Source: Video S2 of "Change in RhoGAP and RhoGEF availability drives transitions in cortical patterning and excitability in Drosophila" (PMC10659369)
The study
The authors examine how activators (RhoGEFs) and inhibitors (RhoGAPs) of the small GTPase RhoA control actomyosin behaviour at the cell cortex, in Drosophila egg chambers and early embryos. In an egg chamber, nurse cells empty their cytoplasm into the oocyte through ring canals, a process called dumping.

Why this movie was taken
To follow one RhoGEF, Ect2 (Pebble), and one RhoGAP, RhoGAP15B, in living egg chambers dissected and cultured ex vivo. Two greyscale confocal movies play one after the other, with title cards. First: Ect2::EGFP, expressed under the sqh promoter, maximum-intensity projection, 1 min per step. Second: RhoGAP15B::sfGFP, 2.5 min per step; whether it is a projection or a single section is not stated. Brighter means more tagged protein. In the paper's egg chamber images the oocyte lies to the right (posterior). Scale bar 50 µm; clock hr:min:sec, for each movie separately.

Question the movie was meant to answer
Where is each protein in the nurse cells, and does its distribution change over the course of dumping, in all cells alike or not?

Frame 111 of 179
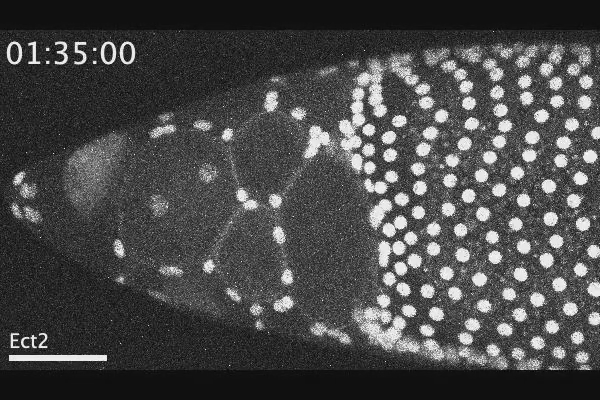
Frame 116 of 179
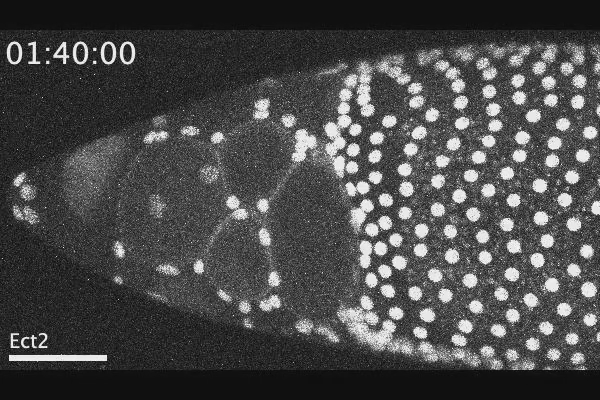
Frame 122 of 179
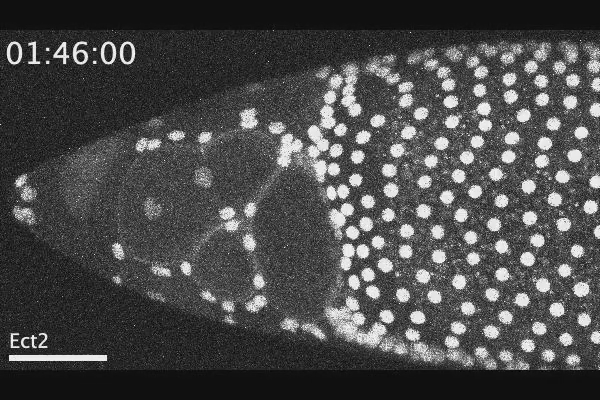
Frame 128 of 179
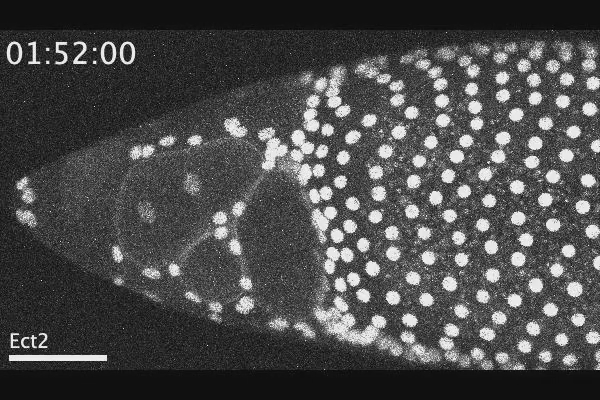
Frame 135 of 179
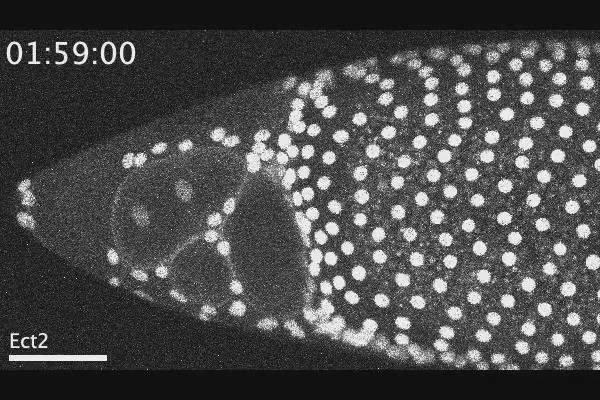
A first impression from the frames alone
Two nurse cells lose their shared border and become one smooth compartment late in dumping. Seen: at 1:40–1:41 a continuous Ect2-bearing line separates the two cells. By 1:46 only a short dorsal stub is left, and by 1:52 the stub and the notch beside it are gone. The two territories then share one rounded outline with even haze and stay undivided to 1:59. Neighbouring borders in the same view remain clear or sharpen, so general signal loss does not explain it. Inference: the membranes tore or fused and retracted, opening a route for cytoplasm that bypasses the ring canals. Contraction raised by the extra Ect2 transgene could contribute. Alternatives are a border sliding out of the imaged depth, or a stretched follicle cell sheet withdrawing from a border that persists. The background describes transfer through ring canals only.

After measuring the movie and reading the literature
Two nurse cells fuse late in dumping
In one fly egg chamber carrying extra tagged Ect2, the wall between two neighbouring nurse cells disappears late in dumping and they take on a single rounded outline; the authors note in one sentence that slight Ect2 excess sometimes leads to such fusion.

Three tests that would settle this could not be run: a membrane marker through the full depth, a tracer to show mixing, and a matched chamber without the transgene. The conclusion therefore covers one border in one chamber.

Nurse cells are separated by membrane and linked by ring canals. Late in dumping in the Ect2::EGFP chamber, one partition disappears. The same line measurement on four borders shows one losing its contrast (22.7 to 7.2 grey levels, the level inside cells) and three keeping theirs (37.5 to 45.6, 24.9 to 29.8, 33.1 to 30.1). Fading or bleaching cannot explain that. The loss starts beside the ventral vertex at about frame 120 (1:44); a dorsal stub shortens over the next few minutes; by 126-128 stub and notch are gone and one smooth outline encloses both territories. The ends of the border drift from about 60 to 83 px apart, starting before the gap is visible. The even haze that the first reader noted is no evidence of mixing, as the two cells were equally bright beforehand.

A projection can mislead, and stretched follicle cells along the borders also carry Ect2. The paper's Fig. 3A appears to show this chamber. Its 90-minute projection resembles frame 117, with the line present, yet the single section below it shows a notch and stub but no visible wall. This argues against a shift in depth and against mere withdrawal of a follicle sheet, although the match is by eye and the section is noisy.

The best reading is fusion of the two cells, about 85%. Whether the membrane tore, fused or opened from a ring canal is untested, as is any flow around the ring canals. The cause is also untested. The authors state that slight Ect2 overexpression sometimes led to cell fusion and complicated quantification, which agrees with the first reader's guess. Against it, the one clip of germline Ect2 overexpression keeps its visible borders, and late breakdown or culture damage remains possible. I put surplus Ect2 at about 60%.

None of the three other movies opened shows an equally clear case, but they label myosin, and no second Ect2 movie exists here. Loss of nurse cell partitions is well known in other settings: germline overexpression of Dock gives collapsed ring canals and multinucleate nurse cells (PMC8106954). The authors' legends and captions do not mention this event, and Fig. 2 and Figs S1-S2 do not plot it. The event is real, the phenomenon already acknowledged, and only its time course is left as new.

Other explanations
1) Border slides out of the imaged depth or tilts: about 0.06. For: the projection may not span the whole chamber. Against: a gap starting at one end, a retracting stub, notch rounding, three neighbours unchanged, a section already open. 2) Only a stretched follicle cell sheet withdraws while nurse cell membranes stay: about 0.06. For: Ect2 is also made in follicle cells and nuclei lie on this line. Against: Ect2 outlines the merged compartment but no partition; convex outline; no wall in the section. 3) A partition persists but has lost Ect2: about 0.03; three neighbouring borders keep theirs, but without a membrane marker this is not excluded. 4) Display, bleaching or compression artefact: below 0.01. As alternative causes of a real fusion: normal late breakdown of nurse cells, or culture and light damage, together about 0.3; a ring canal on this border as the starting point is possible and untested.

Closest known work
PMC10659369 (source, opened): same phenomenon, system and suspected cause, stated in a sentence; what it lacks is the sequence for this chamber. PMC8106954 (opened): Dock overexpression in the germline collapses ring canals and gives multinucleate nurse cells, with defects of membrane integrity; its introduction cites many older papers where loss of cytoskeletal, adhesion or membrane trafficking factors gives ring canal detachment and multinucleation. Same: nurse cells lose their partitions. Different: earlier, from mid-oogenesis, another protein, shown in fixed images in the passages read, not late dumping. Reference 13 of the source paper (credited with fusion on RhoGAP15B loss) was searched for but not found or read. PMC3723691 (flapwing; ring canals in cyst formation): seen in searches only, not opened. Left as new: only the minute-by-minute course of one event.

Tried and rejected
Haze equalisation as a mixing test: the cells were already equal before the loss. Middle border segment: contaminated by a nucleus. Random-line null: upper tail contaminated by nuclei, only the median used. RhoGAP15B mutant clip of Video S1, 1:02-1:05: a lobe of one cell is drawn back, borders persist. RhoGAP15B-RNAi clip: outlines change too fast to call fusion. Ect2-OE clip: no border loss seen. RhoGAP15B::sfGFP chamber: visible borders persist.

